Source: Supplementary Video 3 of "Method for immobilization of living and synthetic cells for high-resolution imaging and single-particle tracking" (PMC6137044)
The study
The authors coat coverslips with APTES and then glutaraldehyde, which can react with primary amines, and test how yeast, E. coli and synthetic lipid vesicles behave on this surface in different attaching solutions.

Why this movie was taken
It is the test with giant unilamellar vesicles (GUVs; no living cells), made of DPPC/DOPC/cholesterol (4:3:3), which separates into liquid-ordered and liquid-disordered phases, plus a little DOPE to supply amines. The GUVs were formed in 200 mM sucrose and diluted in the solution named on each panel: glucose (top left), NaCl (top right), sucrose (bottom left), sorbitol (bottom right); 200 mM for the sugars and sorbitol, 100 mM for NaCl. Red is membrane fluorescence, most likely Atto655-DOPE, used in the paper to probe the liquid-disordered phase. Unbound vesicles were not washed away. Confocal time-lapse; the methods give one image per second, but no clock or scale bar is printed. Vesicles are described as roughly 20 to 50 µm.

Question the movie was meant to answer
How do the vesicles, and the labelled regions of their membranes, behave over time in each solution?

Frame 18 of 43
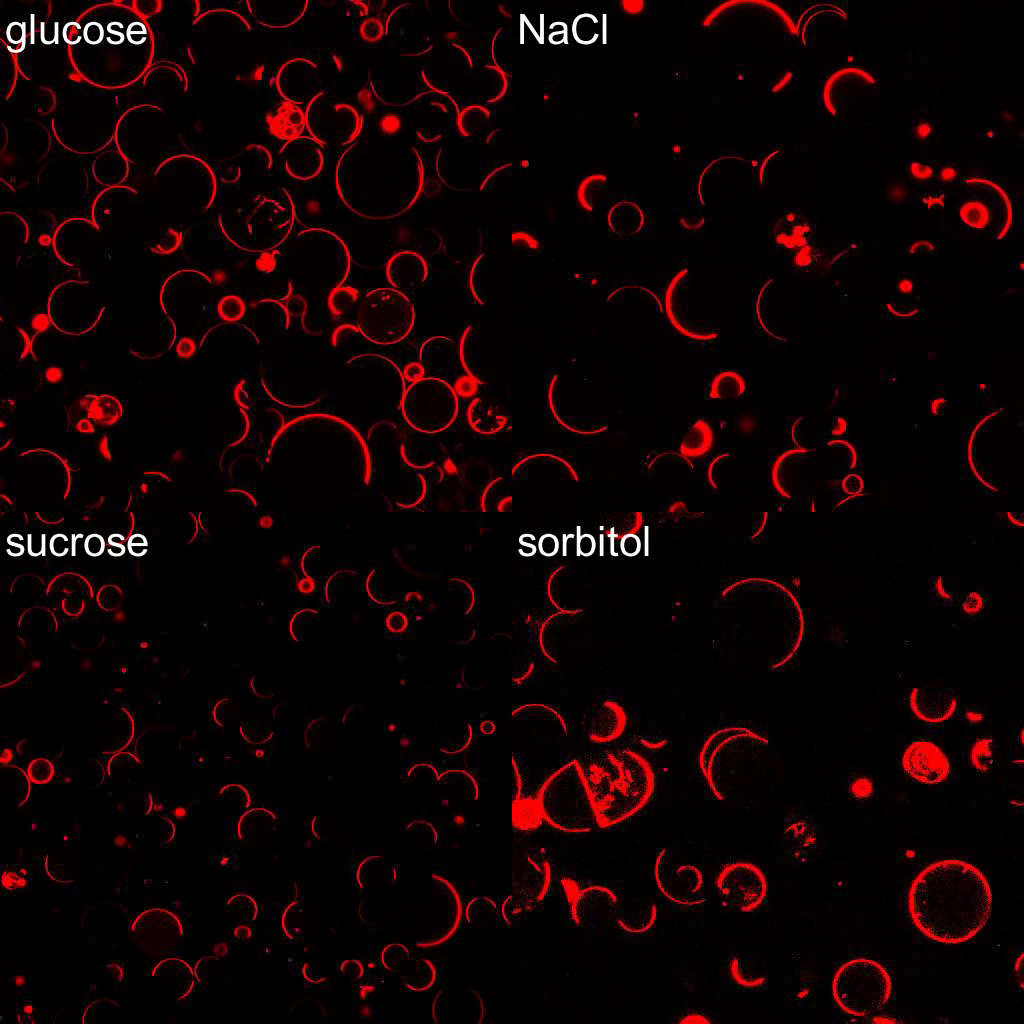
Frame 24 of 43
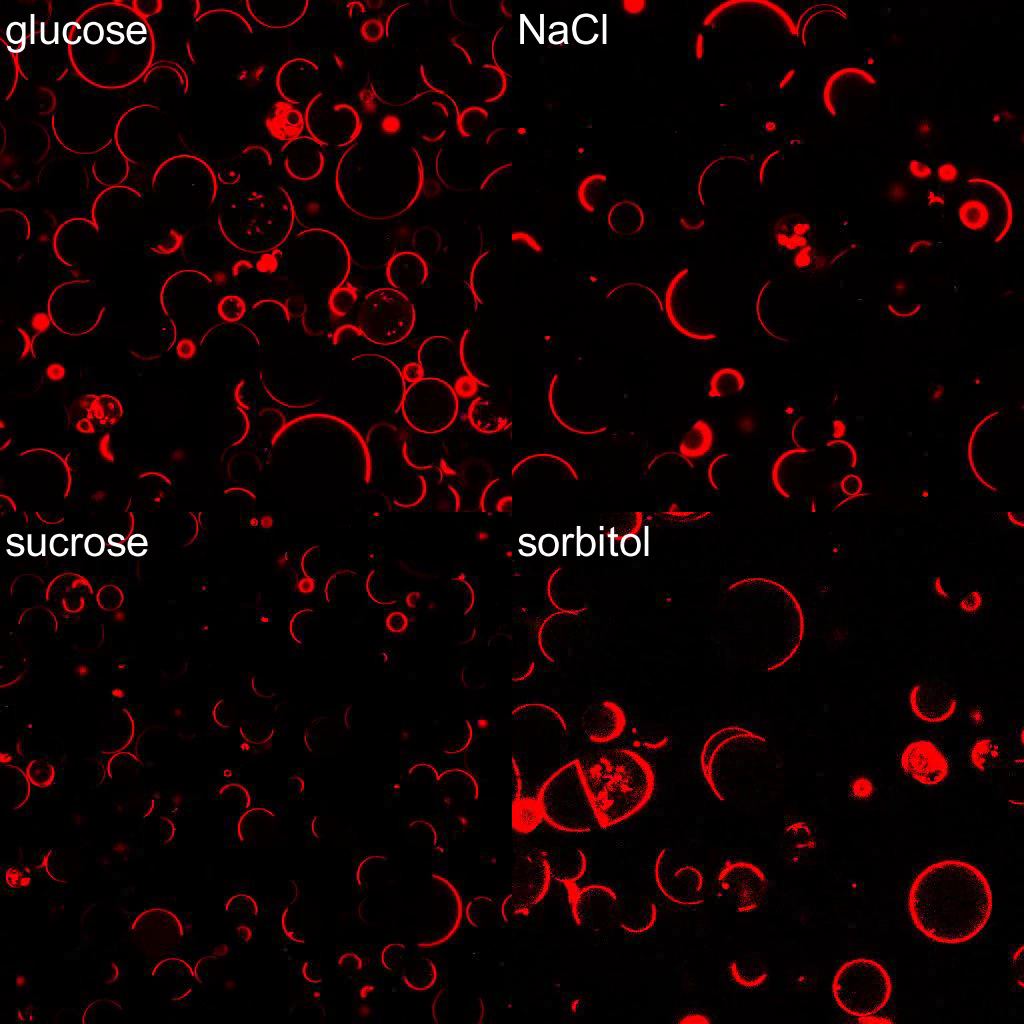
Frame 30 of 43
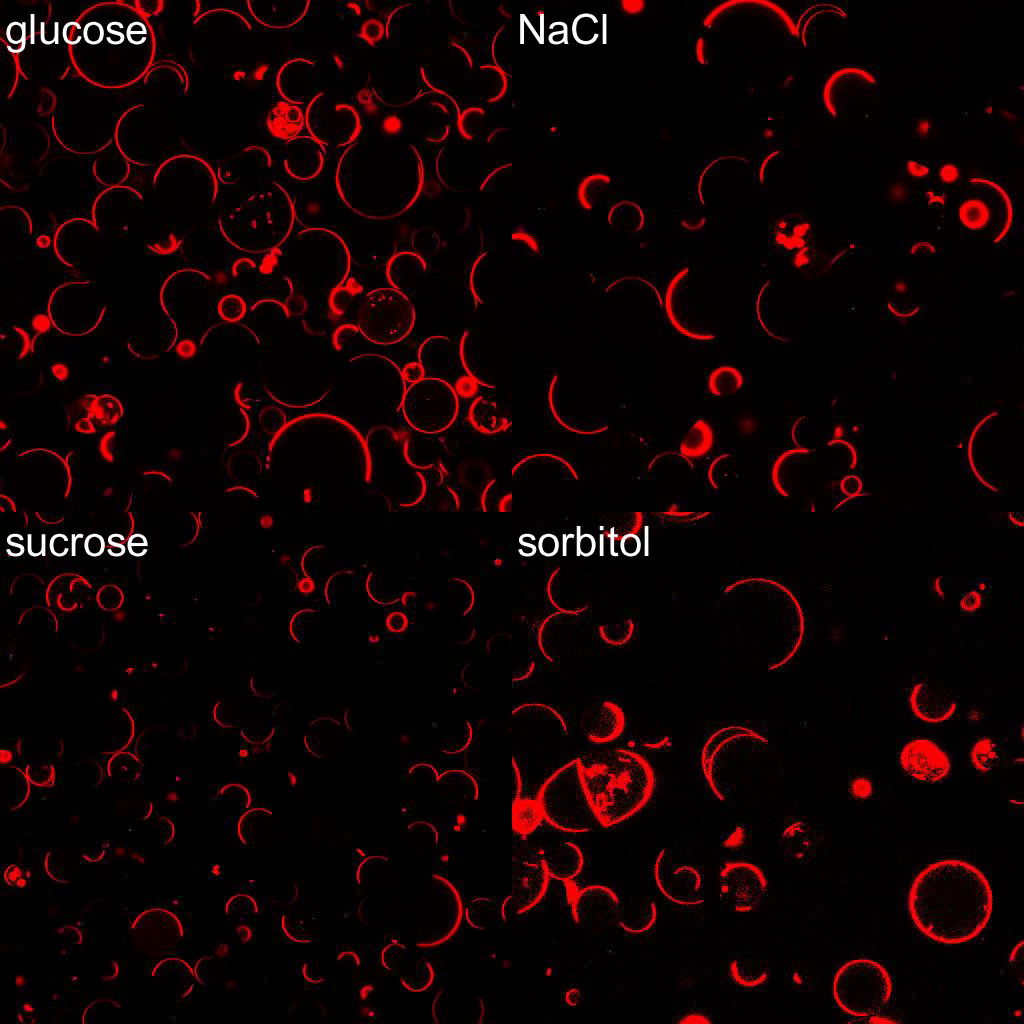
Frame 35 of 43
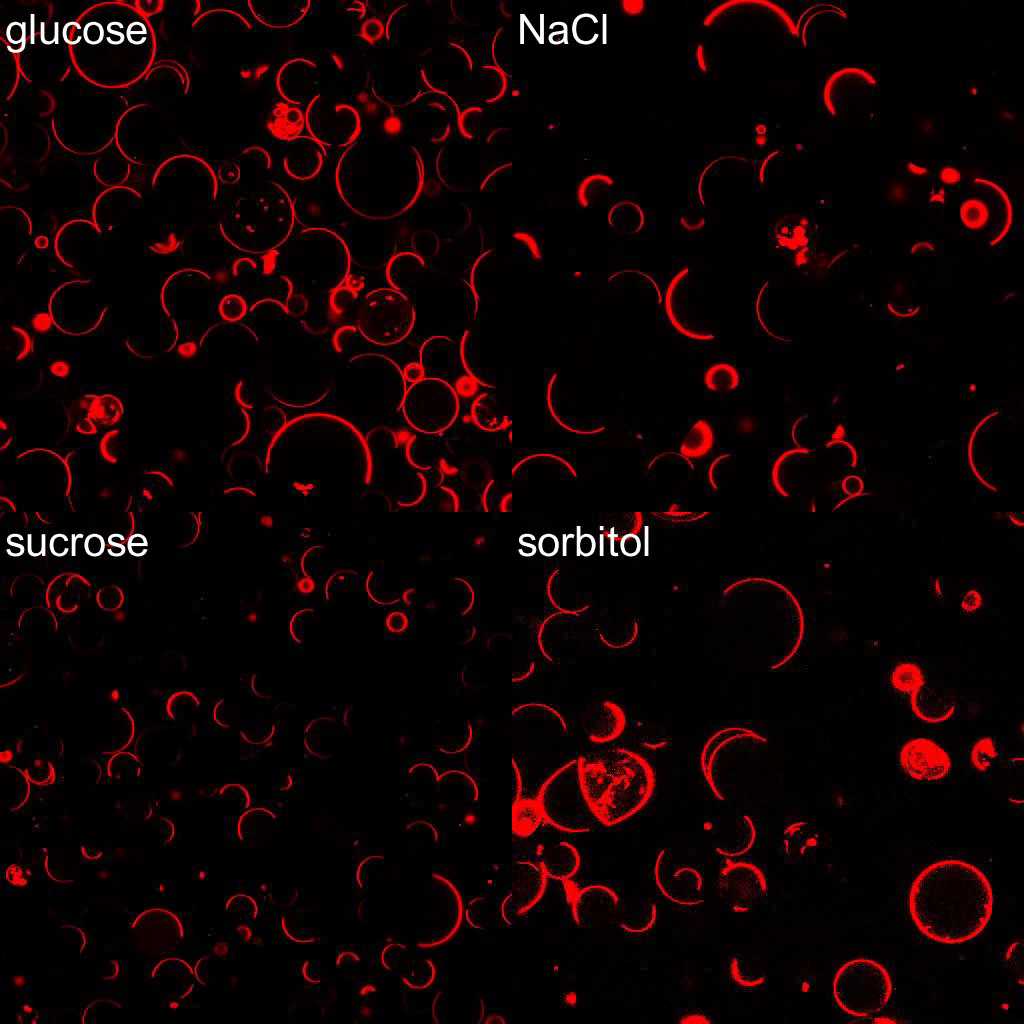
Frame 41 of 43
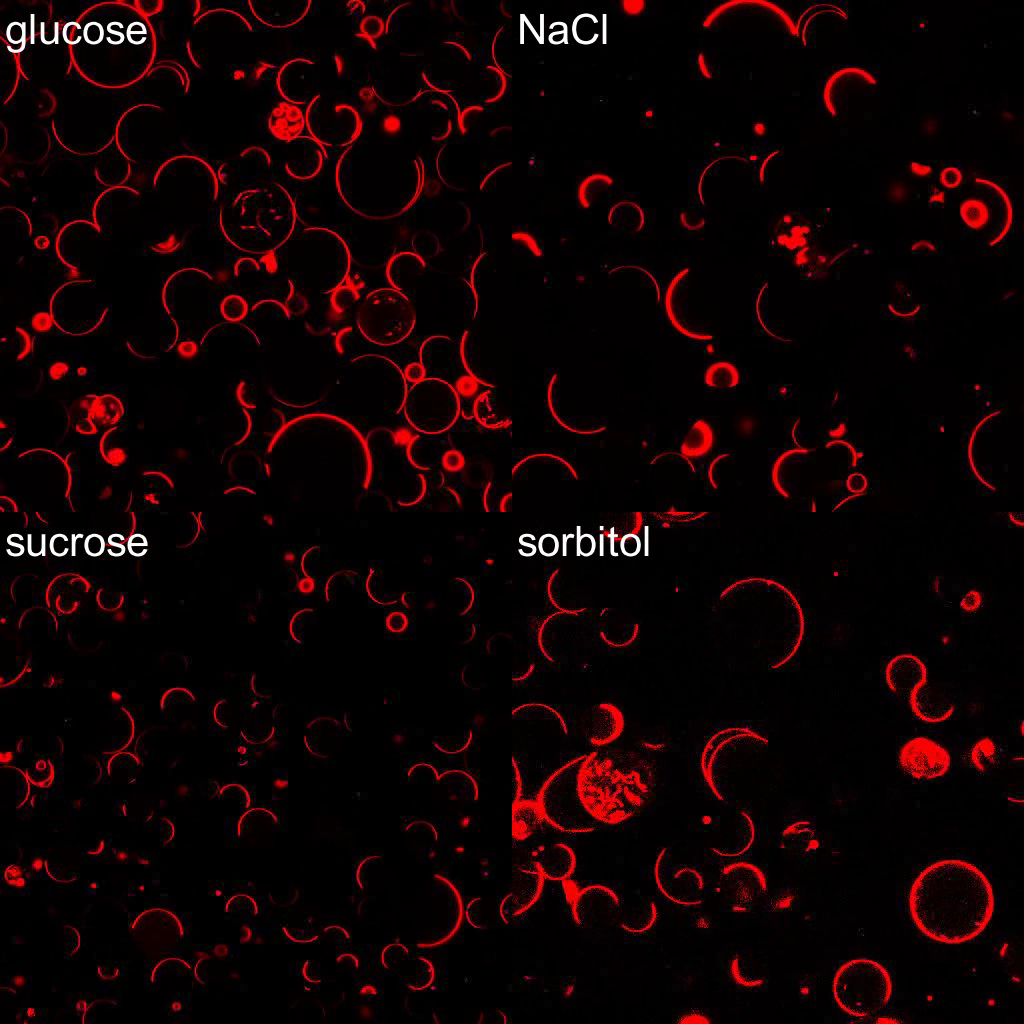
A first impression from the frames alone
The shared wall bows only after the neighbouring compartment's labelled outline and the attached body have begun to change. Seen: up to about frame 17 the lower outline of the emptier compartment is a broken labelled line. By about frames 19-22 it is a continuous arc that ends short of the wall junction. The wall is flat to about frame 24, then bows steadily into that compartment. Over roughly frames 22-43 the filled bright body at the far end also turns into a hollow ring, so the change reaches the whole assembly. Established: the shape of a shared wall is set by the pressure difference across it and by the balance of membrane tension and adhesion where three membranes meet. Inference: disordered domains joining or sliding along the outer membrane could change tension at the junction, so the wall could bow without osmotic flow. A whole-assembly tilt or depth change would also explain the hollowing body, and is now the stronger rival to a pressure difference.

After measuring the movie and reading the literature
Wall between two joined vesicles reverses its bow
In one pair of joined artificial lipid vesicles (the only one found), the shared wall starts bowed very slightly one way, flattens, and then bulges strongly the other way while the measured outer edges stay still; what drives this, and the claimed trigger in the labelled outline, are untested.

Untested first: one optical plane, no volumes, no lumen dye and one pair, so neither cause nor order-as-cause can be decided here. The two other movies contain no vesicles, and no second flat-walled pair was seen by eye in this one.

Two joined lipid vesicles in the sorbitol panel share a wall. The first reader said it stays flat to about frame 24 and bows only after the left vesicle's labelled outline and an attached bright body have begun to change.

The bowing is real and large. Perpendicular profiles at three thresholds show the wall faintly bowed towards the bright right vesicle in 16 of 16 early frames, mixed in frames 17-24, and bulging into the left vesicle in 19 of 19 frames from 25. So it reverses rather than starting flat. The same fit is stable on 5 of 6 static arcs; the sixth failed for a technical reason. Onset depends on baseline: frames 21-25 by threshold or broken-line fit, but a drift is present from about frame 11, with a first clear step at 16-17.

The claimed order holds only in part. The attached body changes from the first frames. The outline gap closes at frames 16-18, together with the wall's first step and after its drift began. The arc's end near the junction was already in place in frame 1 and hardly moves until about 36. Domain fusion in these vesicles is reported in the paper. A brief closure does not readily explain a bow that goes on accelerating.

The tilt or depth rival is weakened, not excluded. To frame 39 the right rim and upper-left outline stay within about half a pixel, and a fixed dome-shaped wall cannot change curvature sign with depth; but a rim near its equator could hide up to about 12 px of depth change. The attached body may itself be moving through focus. In frames 40-43 the bright right rim vanishes, and tilt is plausible there.

The best account, at about even odds, is that the right vesicle rounds up into a slacker partner: one circle fits wall and rim progressively better, 2.1 to 0.9 px, yet still worse than the rim alone. The driver is unknown.

The paper does not mention this pair and describes GUVs as nearly spherical. The nearest opened work, on red-cell and vesicle doublets, already describes flat and bulged contacts. What is left as new is one time course of a reversing wall.

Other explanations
(1) Depth change or tilt of the assembly, about 0.25. For: attached body grows and hollows like a sphere cut nearer its middle; interior texture rises and the right rim vanishes in 40-43; a rim cut near its equator would hide up to about 12 px of depth change within 0.5 px, so rim stability alone does not exclude it. Against: to frame 39 rim and left outline are fixed while the wall turns to 63 deg; a fixed spherical-cap wall keeps one curvature sign at every depth, but the measured sign changes, though a saddle- or S-shaped wall would escape this; large neighbours steady.
(2) Domain merging changes tension at the junction, about 0.1. For: closure (16-18) coincides with the wall's first fast step. Against: wall began to turn from about frame 11; closure is over in 2-3 frames but the bow accelerates for about 20 more; the arc end near the junction hardly moves to frame 36; no lead in frame-to-frame steps of body brightness against wall. Tension itself was not measured.
(3) Adhesion-driven wrapping or buckling of the contact, about 0.1. For: known class (PMC12636076, PMC5554189). Against: no polymer or lectin named in the methods; adhesion unmeasured.
(4) Compression or display artefact, <0.05: three thresholds agree and static controls are stable.

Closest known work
Nearest: PMC5554189 (opened): red-cell doublets and vesicle-doublet simulations whose contact is flat, bulged (male-female, parachute) or S-shaped depending on adhesion and reduced volume. Same: flat versus bulged contact between two soft bodies. Differs: set by adhesion strength and cell properties, shapes at equilibrium, no lipid phases. Left as new: only a single time course in which the wall of a phase-separating GUV pair passes through flat and reverses.
PMC12636076 (opened): one GUV wrapping another by depletion adhesion. Same: GUV pair with curved contact. Differs: polymer-driven, no phase separation; passages read concern equilibrium shapes.
PMC5792463 (opened): lectin-linked GUVs form planar junctions over time. Same: joined GUVs with flat interfaces. Differs: contacts grow; no bulging in passages read.
PMC6137044 (source, opened): domain fusion only.
PMC4197780 (abstract opening only): tension and domains coupled in single GUVs under hypotonic shock; single vesicles, not pairs.

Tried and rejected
First wall fit on fixed rows printed nothing, replaced by perpendicular profiles. Whole-rim circle fit was noisy (radius 33-43 px); fixed-angle positions and a narrower rim fit (32-37 px) used instead. 'Final wall radius equals rim radius' was withdrawn as a stand-alone argument: the fit overstates strong curvature by about 9% and the joint circle still misfits at frame 39. Rim stability as an exclusion of depth change was weakened by a geometric check. Circle fits of incomplete neighbour arcs, the small-ring control, the 'lower at x580' outline measure (neighbour contamination) and one phase-correlation box (topC) were unusable. Lead-lag correlation gave nothing; with one event and monotonic trends it has no power.

